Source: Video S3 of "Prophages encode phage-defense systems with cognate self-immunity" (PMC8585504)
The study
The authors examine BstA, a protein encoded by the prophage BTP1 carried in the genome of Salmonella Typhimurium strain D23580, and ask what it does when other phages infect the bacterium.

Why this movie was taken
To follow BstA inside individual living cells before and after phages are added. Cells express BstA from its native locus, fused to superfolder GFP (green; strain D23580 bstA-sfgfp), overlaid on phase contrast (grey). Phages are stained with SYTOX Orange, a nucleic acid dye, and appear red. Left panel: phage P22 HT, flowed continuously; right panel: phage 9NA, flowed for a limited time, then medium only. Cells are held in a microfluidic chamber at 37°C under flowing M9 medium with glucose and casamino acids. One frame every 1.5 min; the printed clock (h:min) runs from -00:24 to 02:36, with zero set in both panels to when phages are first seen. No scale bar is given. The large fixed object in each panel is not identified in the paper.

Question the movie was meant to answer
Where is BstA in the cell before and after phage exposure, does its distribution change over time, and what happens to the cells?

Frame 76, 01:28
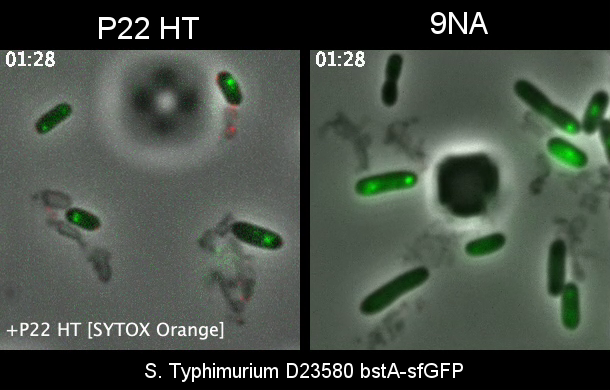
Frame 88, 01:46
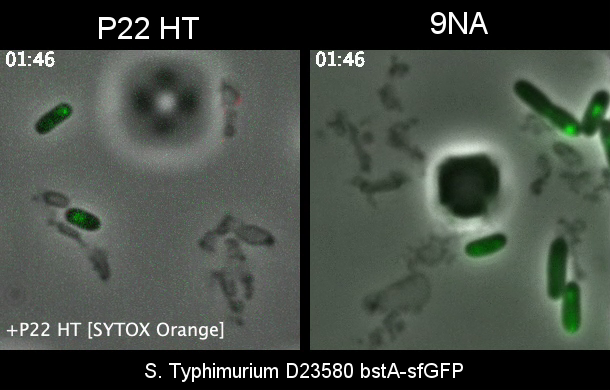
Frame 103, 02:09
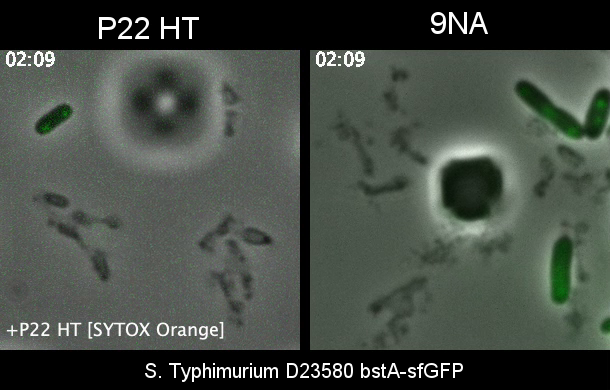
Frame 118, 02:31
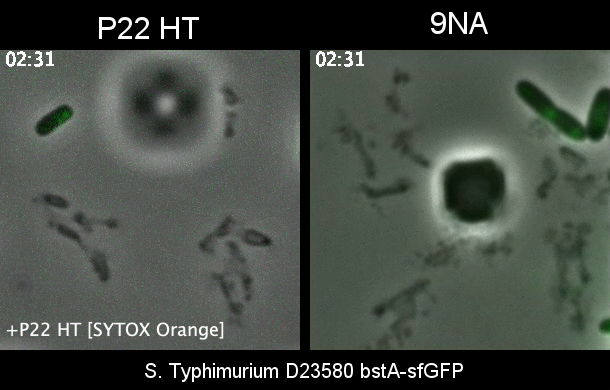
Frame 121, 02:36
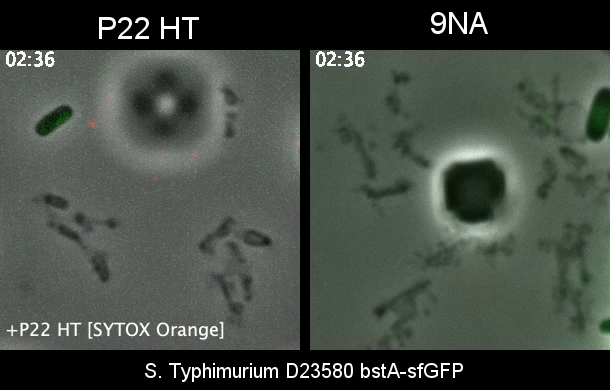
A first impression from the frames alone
Released BstA lingers for minutes around lysed cells despite flowing medium. After the bright 9NA-exposed cell bursts by 02:24, a BstA haze still surrounds its remnants at 02:30 to 02:31. Small BstA specks also stay beside P22 HT remnants over several frames. A free soluble protein should diffuse away over cell-scale distances in seconds, even without flow, so this persistence is longer than the simple dispersal the notes describe. Some released BstA may be bound to a slow structure such as expelled phage or host DNA, or envelope debris. Alternatively, the chamber may restrict exchange, or the glow may come from the out-of-view cell at the corner. If BstA is DNA-bound, the lysate itself would show its interaction.

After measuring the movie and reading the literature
Some BstA lingers beside burst cells
When infected Salmonella burst, most of the defence protein BstA is gone at once, but faint patches stayed for several minutes at some bursts, and at three bursts in a companion movie a remainder overlapped material marked by a phage-DNA label.

The tests that would decide this (free sfGFP released in the same chamber, DNase, a DNA dye on the lysate) do not exist in these movies and cannot be run here. What follows shows persistence and overlap, not binding.

When a phage-infected cell bursts, free cytoplasmic protein should be lost within seconds. The first reader saw BstA-sfGFP lingering and suggested that some is bound to DNA or debris. Two different things sit under that description.

The 9NA haze is weaker than it looked. Clear haze over several frames follows 2 of 8 measured bursts, weak haze 1, none 5. After the 02:24 burst it decays with a half-life of 1-2 min and is back at the pre-burst level by 02:30-02:31, the frames cited. The remaining glow was present beforehand and is brightest toward a corner cell. The 01:49 burst clears in one frame. Colour here is barely refreshed between probable keyframes. I do not read this haze as binding.

The P22 patches are better. Of 10 bursting cells, five sites were measured at fixed points; at 3 of 5 a patch lasted at least three frames: 7.5 min at frame 63, 4.5 min at frame 57, 3 min at frame 100. One lasted two frames and one was not significant. The frame-63 patch lies beside the dark remnant rather than on it.

Video S4 adds ParB-mCherry, which loads on parS-tagged phage DNA. At 3 of 3 scorable bursts residual BstA overlaps a ParB cloud. In the pair bursting at frames 57-58, most BstA is lost within two frames. The remainder decays with half-lives of 2.2 and 3.4 min to 16% and 52% of its early local excess after 36 min; the right-hand burst decays with 7.0 min to 19% after 58 min. Upper-cloud red is conserved, so labelled material is not washed away there. Bleed-through is capped at about 4% of red and cannot explain 2 of 3 residues; it could explain the upper one.

Against my reading: overlap is best with a 10-12 px shift; the lower speck is compact and could be an aggregate; right-hand red falls by half; the strain differs; bleaching may contribute.

Inference, 0.45: a minority of BstA stays with released phage DNA.

The paper prints post-burst clouds in Figure S3D but marks only lysis; I found no comment on BstA's fate in the passages read. The nearest opened paper shows released nucleoids outlasting their proteins on chip. What is left as new is small: BstA after phage lysis, at three bursts in one movie.

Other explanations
A. Slow exchange of free protein in the slanted chamber. FOR: broad haze with similar half-life (about 2 min) at 2 of 8 9NA bursts. AGAINST: poor fit for patches fixed for minutes or the 36 min S4 speck. 0.6 for the 9NA haze, 0.1-0.15 for the patches.
B. Aggregate, or BstA stuck to debris or glass. FOR: the S4 lower speck is compact and nearly stationary (509.1 to 510.4 px) and off the red peak. AGAINST: the S4 upper blob is diffuse; the P22 frame-63 patch lies beside, not on, the dark remnant. 0.35 for the patches.
C. Corner-cell glow. FOR: what remains at 02:30-02:31 was present before the burst. AGAINST: the corner cell stays within 32-39 while the transient rises and falls. 0.8 for the late residue, not for the transient.
D. Compression lag. FOR: almost no 9NA colour refresh between keyframes. AGAINST for P22 and S4: P22 colour changes every frame, and S4 phase noise refreshes every frame. No P22 patch was significant across a keyframe. 0.3 contribution to the 9NA haze.
E. mCherry bleed-through (S4): possible at 1 of 3 residues, capped at about 4% of red.

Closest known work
Nearest opened: PMC11873781 (passages). Nucleoids released on chip expand and stay trapped while bulk protein leaves the DNA within seconds of lysis. Same: slow DNA, fast protein. Differs: B. subtilis spheroplasts, detergent or osmotic lysis, no phage or defence protein. Left as new: the fate of BstA after phage lysis, at 3 bursts in one movie.
PMC8585504 (source, opened): BstA co-localises with phage DNA in living cells; not followed after lysis in the passages read.
PMC3869158 (opened, passages): E. coli burst by osmotic shock in under 0.2 s to about 1-3 s; ghosts retain DNA; some cells show biphasic GFP loss, the slow part put down to bleaching of retained GFP. No phage.
PMC4834629 (opened, passages): P. aeruginosa explosive lysis releases eDNA; no defence protein in the passages read.
PMC5300877, PMC5303824, PMC10865782: search results only, not opened.

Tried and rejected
Max-in-box null for the patches: too noisy, and several patches were within a factor of two of it; replaced by fixed-disk nulls, whose spread is itself inflated before frame 63. Values of about 4-5 occur near intact cells before lysis, so late readings at that level are not counted. My earlier statement that a patch persists across keyframe 61 is withdrawn (1.4 sd there). Automatic peak finding sometimes locked on to intact cells. Free mCherry in Video S2: 33 losses, median 1% left at the next frame (5 min), but 33% of events kept 10-80%; not a valid control (agarose, 20x, chosen by loss, bursts not verified). The S4 frame-71 burst: my fixed point missed the cloud (red about 0.2), panel edge. Red and green S4 panels were registered by cross-correlation, so exact co-localisation is not claimed.

